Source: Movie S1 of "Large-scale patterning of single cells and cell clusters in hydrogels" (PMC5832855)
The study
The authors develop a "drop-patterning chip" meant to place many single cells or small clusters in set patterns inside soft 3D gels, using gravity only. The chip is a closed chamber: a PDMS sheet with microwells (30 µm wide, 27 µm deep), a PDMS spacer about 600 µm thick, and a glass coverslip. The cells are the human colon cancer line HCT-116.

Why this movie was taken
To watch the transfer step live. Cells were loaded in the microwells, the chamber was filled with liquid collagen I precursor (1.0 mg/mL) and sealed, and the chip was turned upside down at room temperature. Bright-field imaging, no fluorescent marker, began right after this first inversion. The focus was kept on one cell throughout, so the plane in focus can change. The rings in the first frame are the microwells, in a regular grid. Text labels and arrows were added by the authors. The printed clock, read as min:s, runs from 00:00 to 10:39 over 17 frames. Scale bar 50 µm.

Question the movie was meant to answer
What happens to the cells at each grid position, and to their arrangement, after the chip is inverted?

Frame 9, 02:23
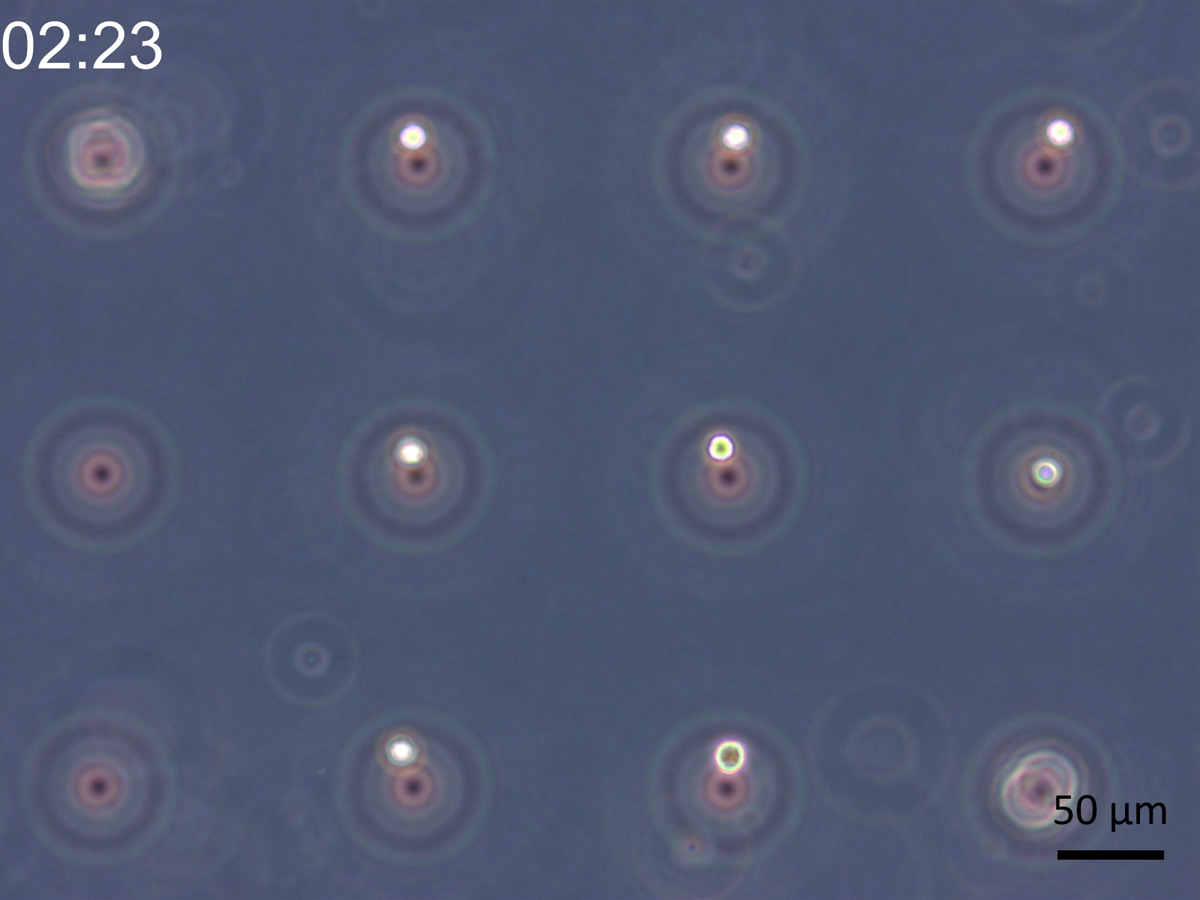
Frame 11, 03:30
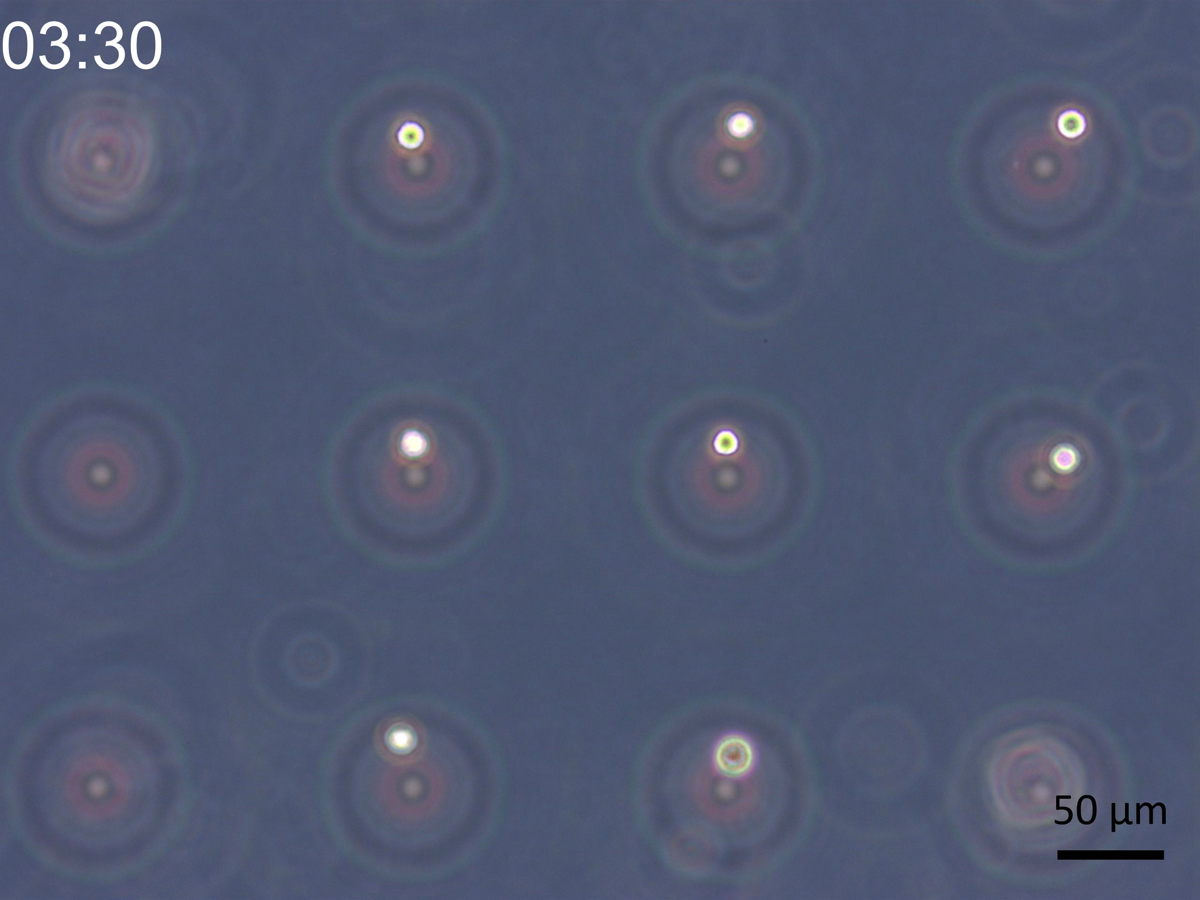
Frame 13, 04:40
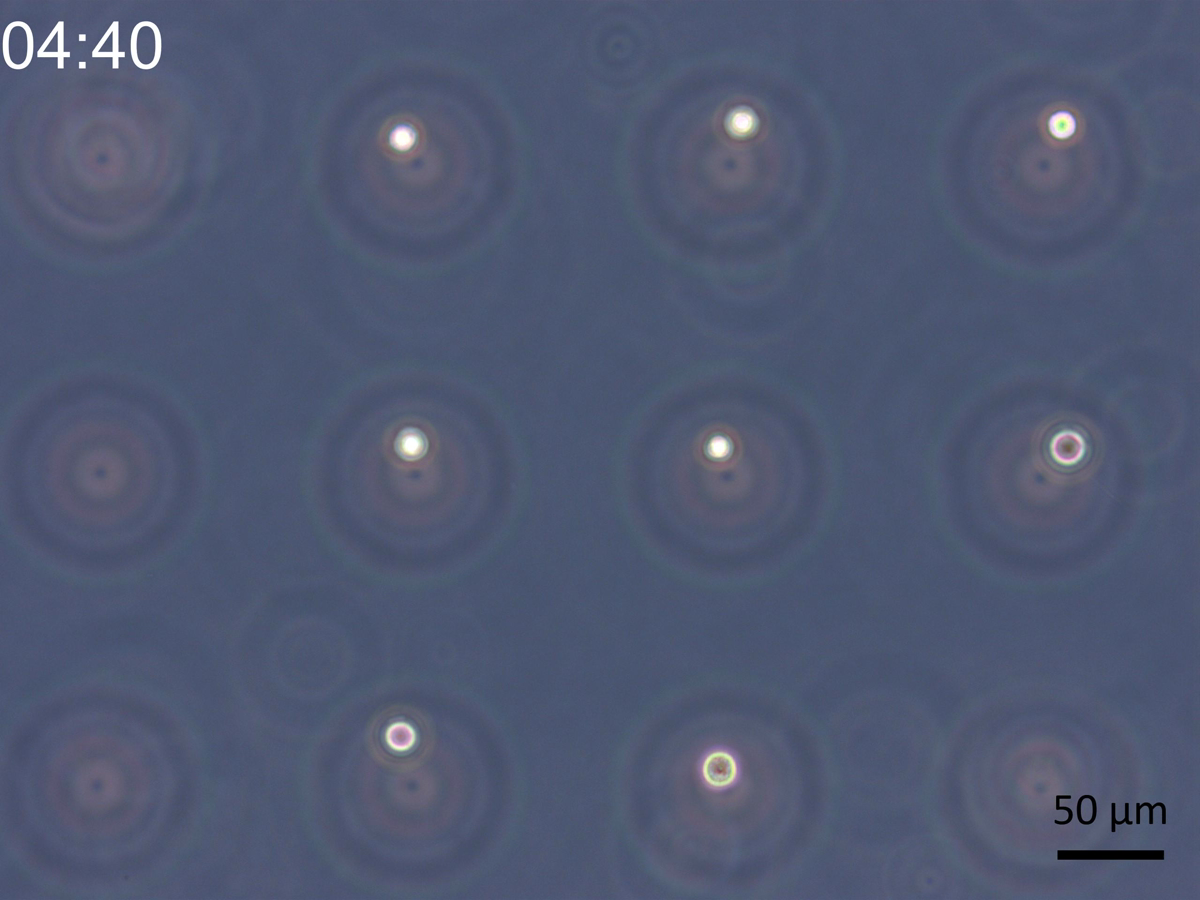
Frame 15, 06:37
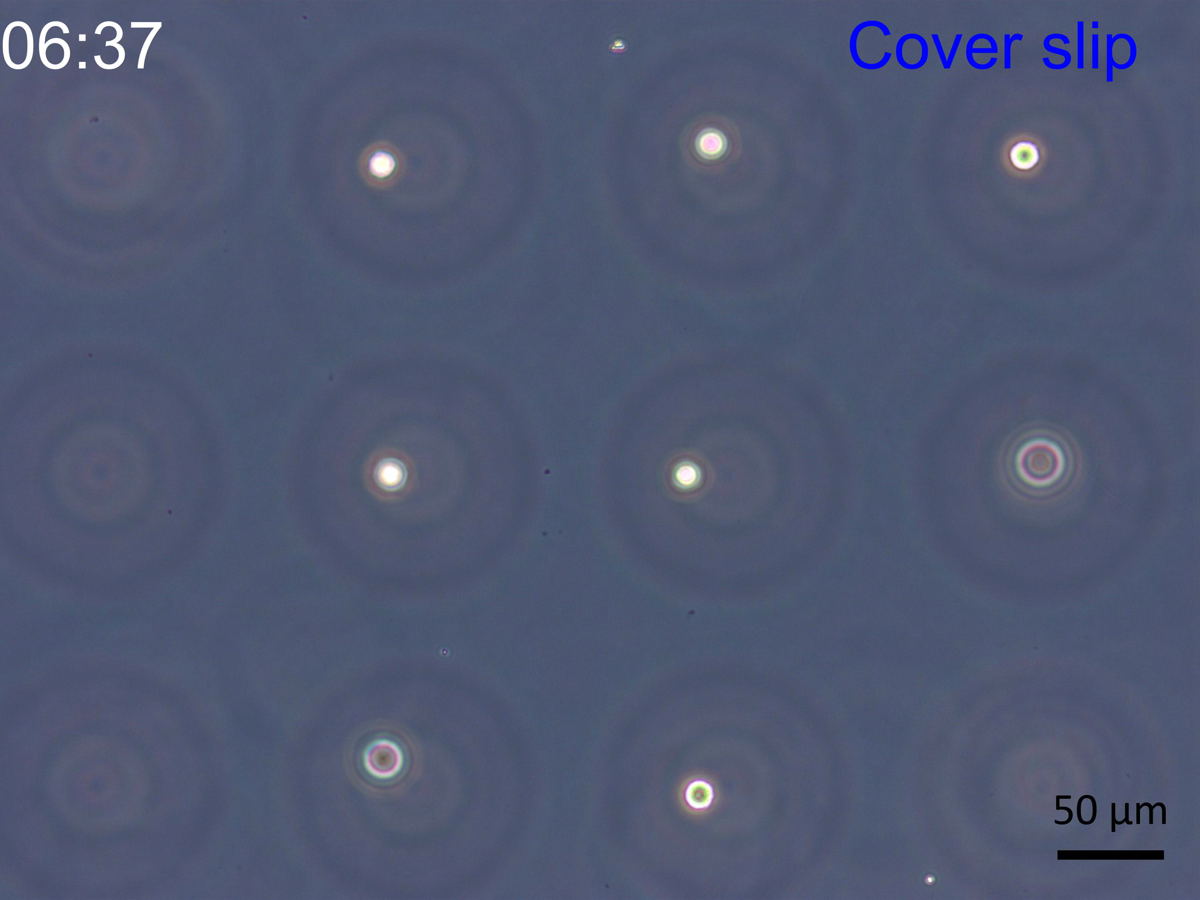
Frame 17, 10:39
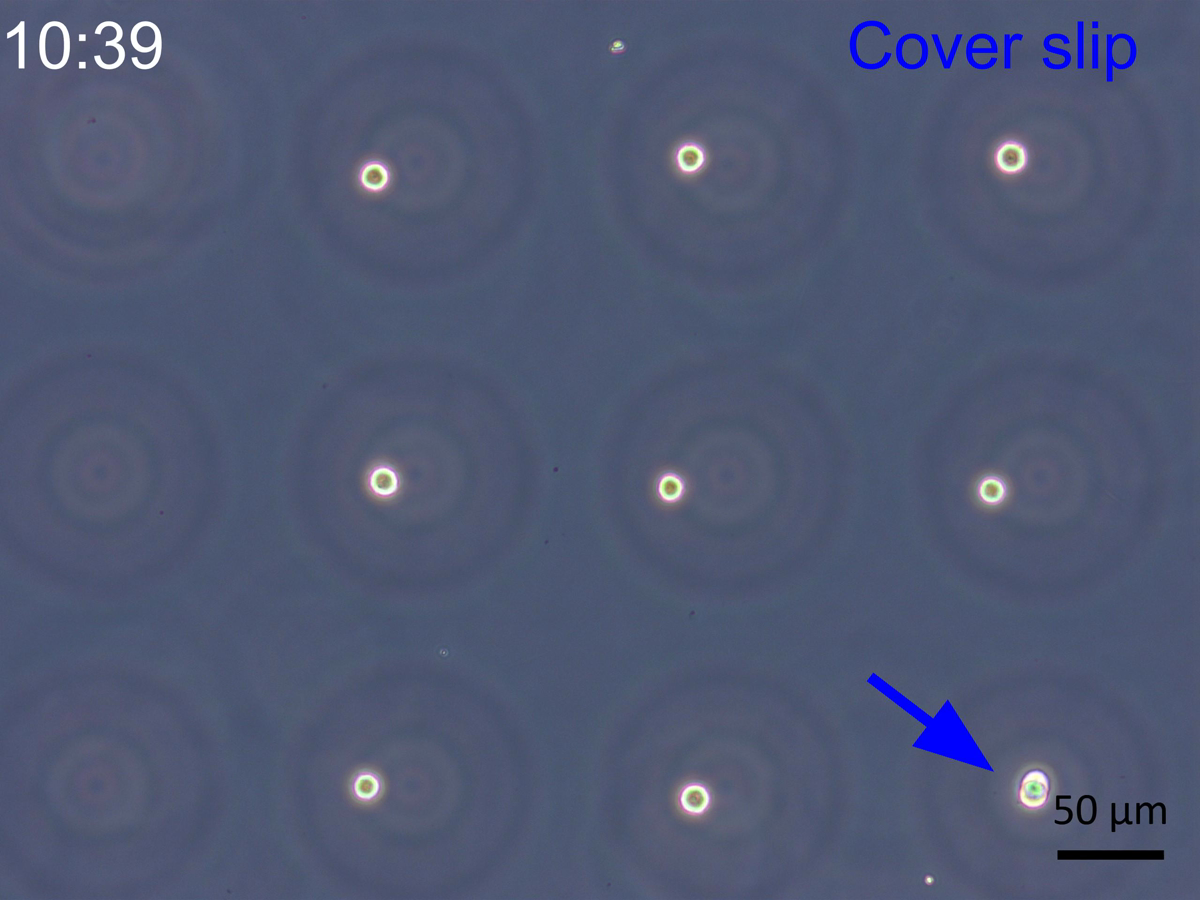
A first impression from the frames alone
The grid stretches sideways at mid-fall, then closes again: drift depends on column as well as depth. Frames: up to 03:30, second-column singles barely move along the row (about 0-3 µm, mostly toward the first column). Third-column singles move about 4-7 µm away from the first column, and fourth-column singles about 13-16 µm. The distance between second- and fourth-column cells grows by roughly 15 µm (about 5%) in both the top and middle rows. By 10:39 it is back within about 5-6 µm of its starting value. At 03:30 the top-row second- and fourth-column cells have similar focus, so probably similar depth, yet they move differently. Depth alone, the explanation in the notes, therefore does not account for the drift. The wells keep their spacing, which argues against a magnification change. Inference: liquid spreads outward in the upper chamber and returns lower down, as in the edge of a slow convection roll. Most of the distortion cancels because each cell crosses both layers. A cell halted mid-fall by gelling would keep the stretched spacing.

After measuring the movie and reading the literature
Falling cell grid stretches midway, then closes again
As eight single cells sink through a closed chamber about 0.6 mm deep, those further along the row are first carried further to the right and later further back, so the grid widens by 5-7% at mid-fall and ends within about 5 µm of its first spacing, probably because of an uneven slow flow that nobody measured directly.

The cause was not measured: no tracers, temperatures or calibrated depths exist, and the only other movie does not show a stretch kept in the gel. What can be said concerns eight single cells and one doublet in one field.

When the chip is inverted the cells do not fall straight. All eight singles drift up the image and then turn back. Along the row, column-4 cells are carried furthest right. At 03:55 the shifts are -3 to +1.5 µm in column 2, +4 to +6 in column 3 and +13 to +18 in column 4 (p=0.0003). Six of eight go right and then left; two column-2 cells only ever go left. By 10:39 the trend is gone (p=0.72). The column 2-4 spacing rises 5% and 7% in the two rows where it can be measured, and ends +4 and -5 µm from its start.

Depth alone does not explain this. Whenever cells in different columns have closely matched focus, the higher column is further right: 21 of 21 pair-frames, 8 pairs. Taking each cell at its own turning point removes clock and focus, and the trend stays (+8.3 µm per column, p=0.0006). The return is larger in higher columns (p=0.008), with one overlap. Cleanly tracked wells stay within about 1-2 px along the row, so magnification is excluded.

A doublet that left its column-4 well late is 16 µm right at 08:18, when most singles have landed. This favours a flow tied to depth over a single early disturbance. It is one object, and its return was weaker than that of its column: it landed near its start, whereas the column-4 singles landed 15-18 µm to the left. A flow that changes with time is therefore not excluded. On the way back, at equal y, the column trend is not significant.

A slow, uneven recirculation in the sealed gap fits best. Buoyancy is plausible but inferred. A roll edge is not shown in columns spanning 0.3 mm, and there is little matching spread along the columns. In S2, after a second inversion and gelling, shifts are scattered; the protocol differs, so this neither confirms nor refutes a frozen stretch.

The paper says that drift may occur and plots final distances (Fig. 4). Its Fig. 2b stills skip the stretched stage, and Fig. S4a shows apparently mid-fall cells without comment on drift. Buoyant loops with opposite flow at two heights and sinking beads are known (PMC5321755). This is a real but modest new case of known physics.

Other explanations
1. One shared path, with cells at different depths: about 8%. For: lags are real and mix with column after 04:40. Against: 21 of 21 focus-matched pair-frames and the turning-point test.
2. Flow changing with time (sealing, leak, bubble, settling after inversion): about 15%. For: the doublet's weaker return; the chamber was just inverted. Against: the doublet's +16 µm excursion at 08:18, after the main episode. One object only.
3. Optical shift or magnification: about 2%. For: wells shift 4-5 px in y with focus. Against: cleanly tracked wells hold x to about 1-2 px against 28-39 px for column-4 cells; no matching stretch in y.
4. Cell-specific causes (adhesion, start place, size): about 4%. For: only 2-3 cells per column. Against: clear column order in all rows; slope +7.4 from well centres.
5. Liquid dragged down by the cells: about 1%; expected sign is opposite (inference).

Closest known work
PMC5321755 (opened in passages): chemical density differences in a closed microchamber drive a loop with opposite flow at 50 and 500 µm height, speed varying along the chamber, with sinking beads. Same kind of flow; differs in a deliberate driver, beads and no cell grid.
PMC5832855 (source, opened): reports in-plane drift and final spacing. What is left as new: the measured reversible mid-fall widening by column, in one field.
PMC11924236, PMC8699288, PMC9622733: search abstracts only, not opened. The searches covered titles and abstracts only.

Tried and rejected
Well fits contaminated by overlapping cells (parts of) discarded. First S2 registration (rms 47-87 px) failed; redone (rms 0.3-0.5 px). Permutation p-values of a check were invalid (one permutation reused); replaced in a check. Debris as extra fixed markers gave unstable positions. My first draft said x and y drift reverse in every single; a check shows this holds for y only. Comparing cells at equal y on the way back gave no significant column trend.

